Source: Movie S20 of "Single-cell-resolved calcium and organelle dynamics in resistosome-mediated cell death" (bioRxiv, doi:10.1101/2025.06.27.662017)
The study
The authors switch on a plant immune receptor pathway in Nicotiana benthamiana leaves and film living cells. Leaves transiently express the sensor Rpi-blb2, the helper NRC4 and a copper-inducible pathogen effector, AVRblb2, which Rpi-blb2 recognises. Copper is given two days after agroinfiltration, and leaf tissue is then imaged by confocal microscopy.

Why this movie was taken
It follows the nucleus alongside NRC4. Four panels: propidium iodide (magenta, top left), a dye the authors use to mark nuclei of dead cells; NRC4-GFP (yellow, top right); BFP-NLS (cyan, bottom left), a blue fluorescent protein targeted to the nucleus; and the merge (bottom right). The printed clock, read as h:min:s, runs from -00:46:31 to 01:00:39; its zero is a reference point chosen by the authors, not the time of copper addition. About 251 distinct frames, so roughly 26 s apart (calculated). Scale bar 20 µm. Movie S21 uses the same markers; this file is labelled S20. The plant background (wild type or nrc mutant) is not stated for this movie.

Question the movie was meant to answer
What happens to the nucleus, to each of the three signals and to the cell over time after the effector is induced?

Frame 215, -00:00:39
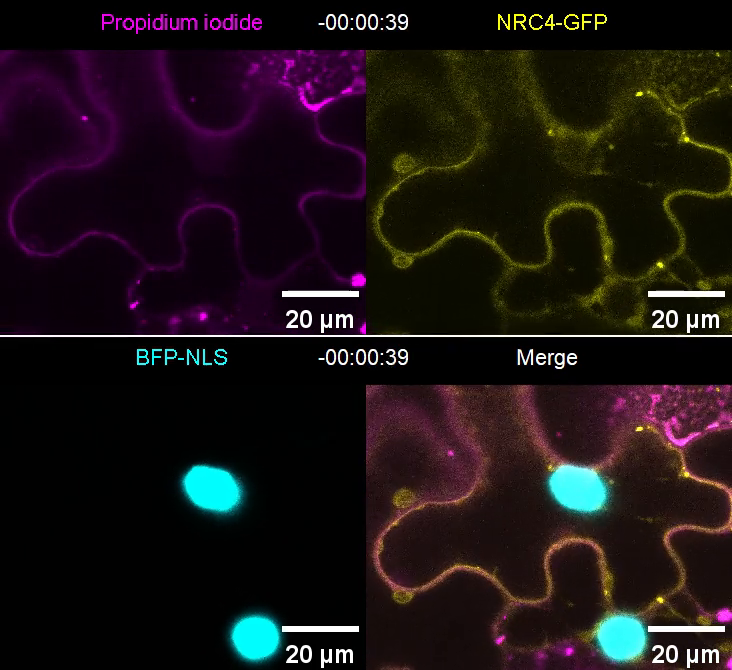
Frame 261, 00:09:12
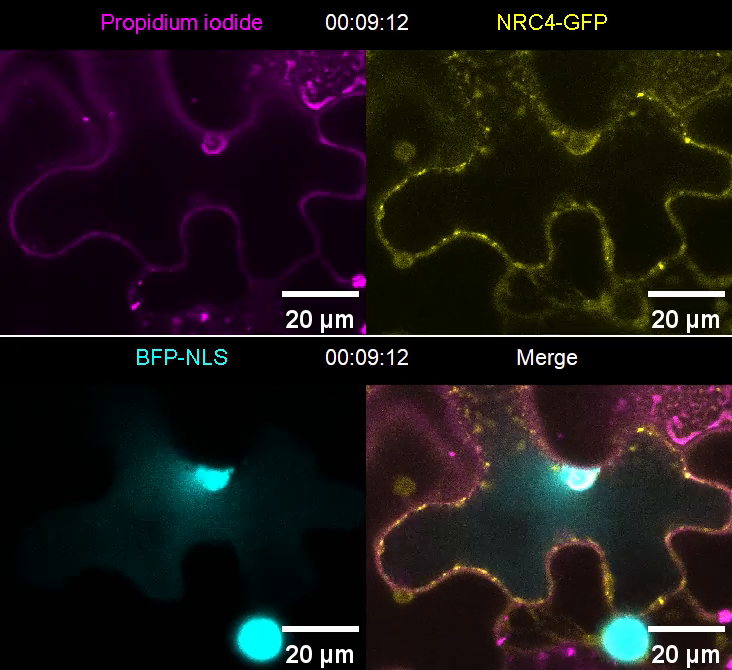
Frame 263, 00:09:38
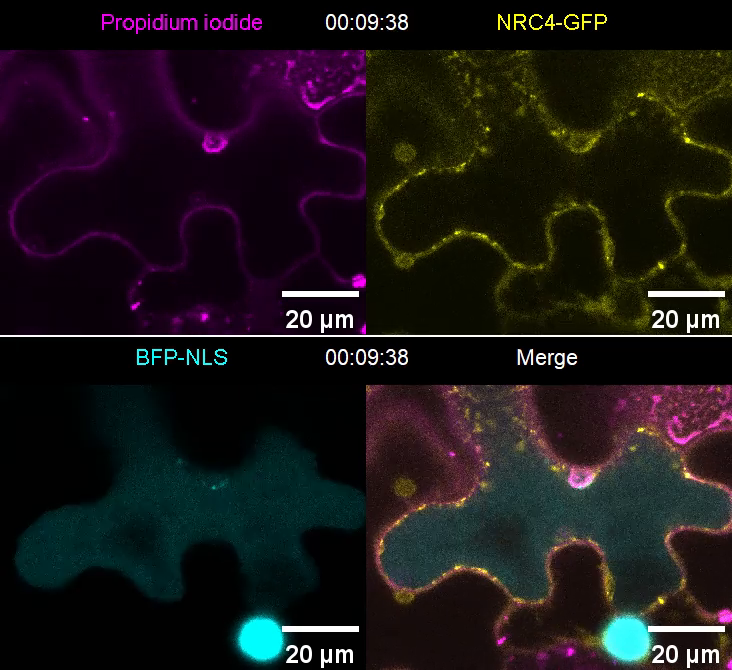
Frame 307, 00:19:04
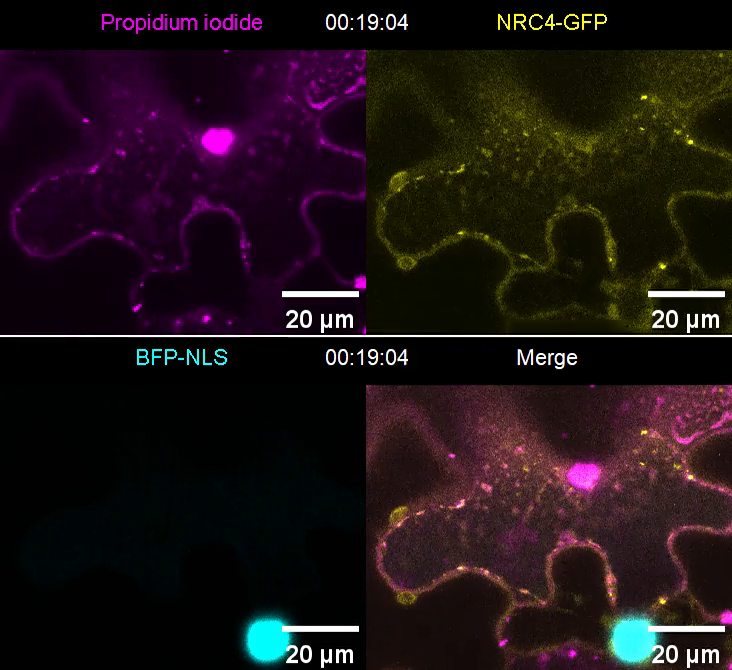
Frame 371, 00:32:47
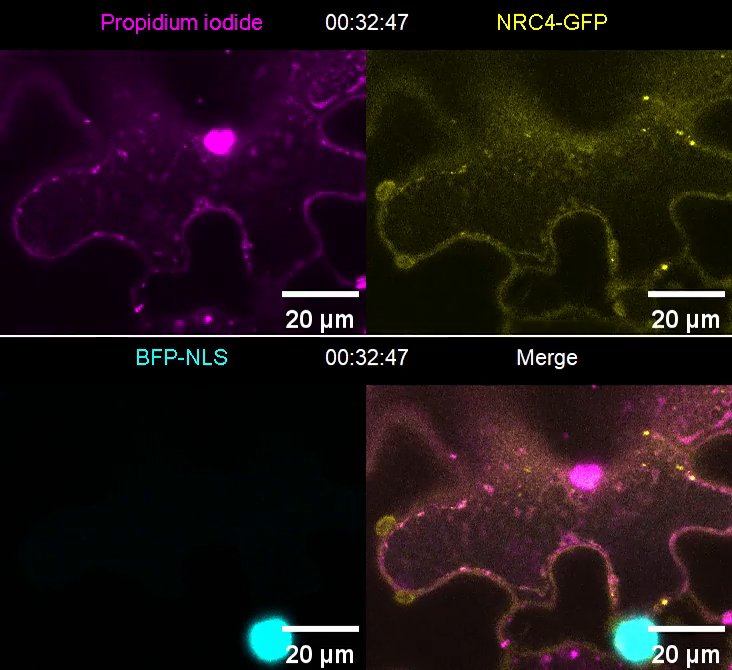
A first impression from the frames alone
The cell keeps its shape and most protein for about six minutes after its vacuole mixes, then collapses abruptly. Seen: after the flood BFP fills the cell with a sharp border. It falls by over a third in about a minute, plateaus to about 00:15:30, then drops to near background by 00:17:30 as the upper border blurs and dye haze and specks appear. Inference: the plasma membrane still holds protein, and perhaps some turgor, after nucleus and tonoplast have failed, so bulk plasma membrane failure is a separate terminal step. This is notable because the presumed executioner is a plasma membrane channel: the membrane may conduct ions yet block protein until late. The two-phase fall suggests early quenching or binding followed by true leakage.

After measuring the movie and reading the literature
Dying plant cell holds protein, then collapses
After its vacuole bursts, a dying leaf cell keeps about half of its peak blue protein signal inside an unchanged outline for about six minutes, then loses most of the rest in about two minutes as the cell appears to sag; one further cell of two checked did the same, less completely.

First, the limits. Whether the late drop is protein leaking out or the cell sagging through the focal plane could not be tested: these are single-plane movies without a membrane marker in the same cell. Turgor was not measured. The full pattern appears in 2 of 3 BFP cells.

When the S20 cell dies, nuclear blue protein floods the vacuole at 8.8-9.6 min and the lumen lights up to a sharp border. The signal drops by about 40% with a time constant near one minute, declines slowly (4.5% per minute) to about 15.4 min, then halves between 16.0 and 17.4 min. During the hold the outline is constant and no BFP is seen outside.

The final drop coincides with propidium iodide and NRC4-GFP entering the lumen; half-times agree within about 0.2 min. Lateral walls move half a micrometre or less, so the collapse looks vertical. A global refocus is unlikely: the strip below stays correlated at 0.99 and the second nucleus keeps its size, although the upper-right region falls to 0.93. The cell is not static during the hold: cortex gradually enters the upper neck. 'Most protein' should read about half the peak.

In S21 the central cell repeats the sequence about 6 min after flooding, but its step removes only about 40% of the signal above background. Its left neighbour holds for about 2.5 min and falls, with no late step. In S5, GCaMP6 stays in a flooded lumen for over 20 min with no step. These speak against an abrupt terminal release in every cell.

I infer that the boundary still blocks a protein of about 27 kDa after the tonoplast fails, although in the S20 cell PI had been entering since about -1 min (Fig. S13C). The wall could contribute, and sagging could explain much of the step. For the first fall, spreading through unseen parts of the cell is more likely than quenching.

The source paper plots the two-step trace for this very cell in Fig. S13C but writes only that BFP 'quickly diminished', and already puts tonoplast rupture before collapse. Fig. S15 puts loss of PM integrity earlier. The principle is in print: in root cap death the membrane admits PI yet stays impermeable to proteins after vacuolar collapse (PMC7615778), and lace plant cells show PM collapse about 20 min after tonoplast rupture. What is left is a modest new case: a late step of unproven cause in two resistosome-killed cells.

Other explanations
1. Geometry: a flattening cell brings its roof into the plane and displaces the lumen, with no true leak (about 40% as the main cause of the step). For: BFP, GFP and PI change together, upper neck first. Against: BFP also falls in the core and left lobe while the lateral outline is still there, and never recovers. Not excluded.
2. The cell wall, not the membrane, holds the protein (about 30% as the main barrier). PMC7615778 raises this. It does not by itself explain a sudden step. Not tested.
3. Global refocus or drift (about 5%): lower strip 0.99, second nucleus unchanged, no rebound; the upper-right drop to 0.93 is the one reading that fits it.
4. Bleaching (about 3%): residual BFP fades at only 1.5-3%/min.
5. First fall: quenching or binding, as the first reader suggested, is possible (about 20%, with proteolysis). Spreading of a pulse into out-of-plane and out-of-field parts fits the one-minute time constant better (about 60%, inference; mTagBFP2 acid stability is established knowledge, not tested). Early partial leak about 20%.

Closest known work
Nearest: PMC7615778 (opened), Arabidopsis root cap developmental death. Same: nuclear-envelope leak, then vacuolar collapse fills the cell with fluorescent protein; the PM admits PI yet stays impermeable for proteins; FM4-64-labelled PM persists. Differs: not immune; protein stays in the corpse for extended periods. Left as new: only the late step down in BFP after flooding in NRC4-killed cells (2 of 3), and its cause is untested.
PMC3466136 (opened), lace plant: tonoplast rupture, then PM collapse about 20 min later on video; no soluble-protein trace in the passages read.
PMC11467418 (not opened; search abstracts): atypical NLR starting death at the vacuole.
PMC4302576 (not opened): stress versus developmental death in lace plant.

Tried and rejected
Global refocus or drift: rejected on the lower strip and second nucleus, with the upper-right region as a partial exception. Repeated frames: none in the S20 window; S21 holds a still at 21:32 and may hold another near 26:34, so its times come from the printed clock and are approximate. A sudden PI rise in S21 near file frame 850 rejected in most ROIs as the 'PI entry' overlay; only the gradual top-lobe rise kept. Bleaching rejected. Whole-cell lateral shrinkage in S20: not found. GCaMP6 in S5: no second step, counted against generality. The lower cell of S20, mostly out of view, was not measured for retention. Values are 8-bit display values, possibly rescaled, so fractions are approximate. Two scripts failed and were rerun.

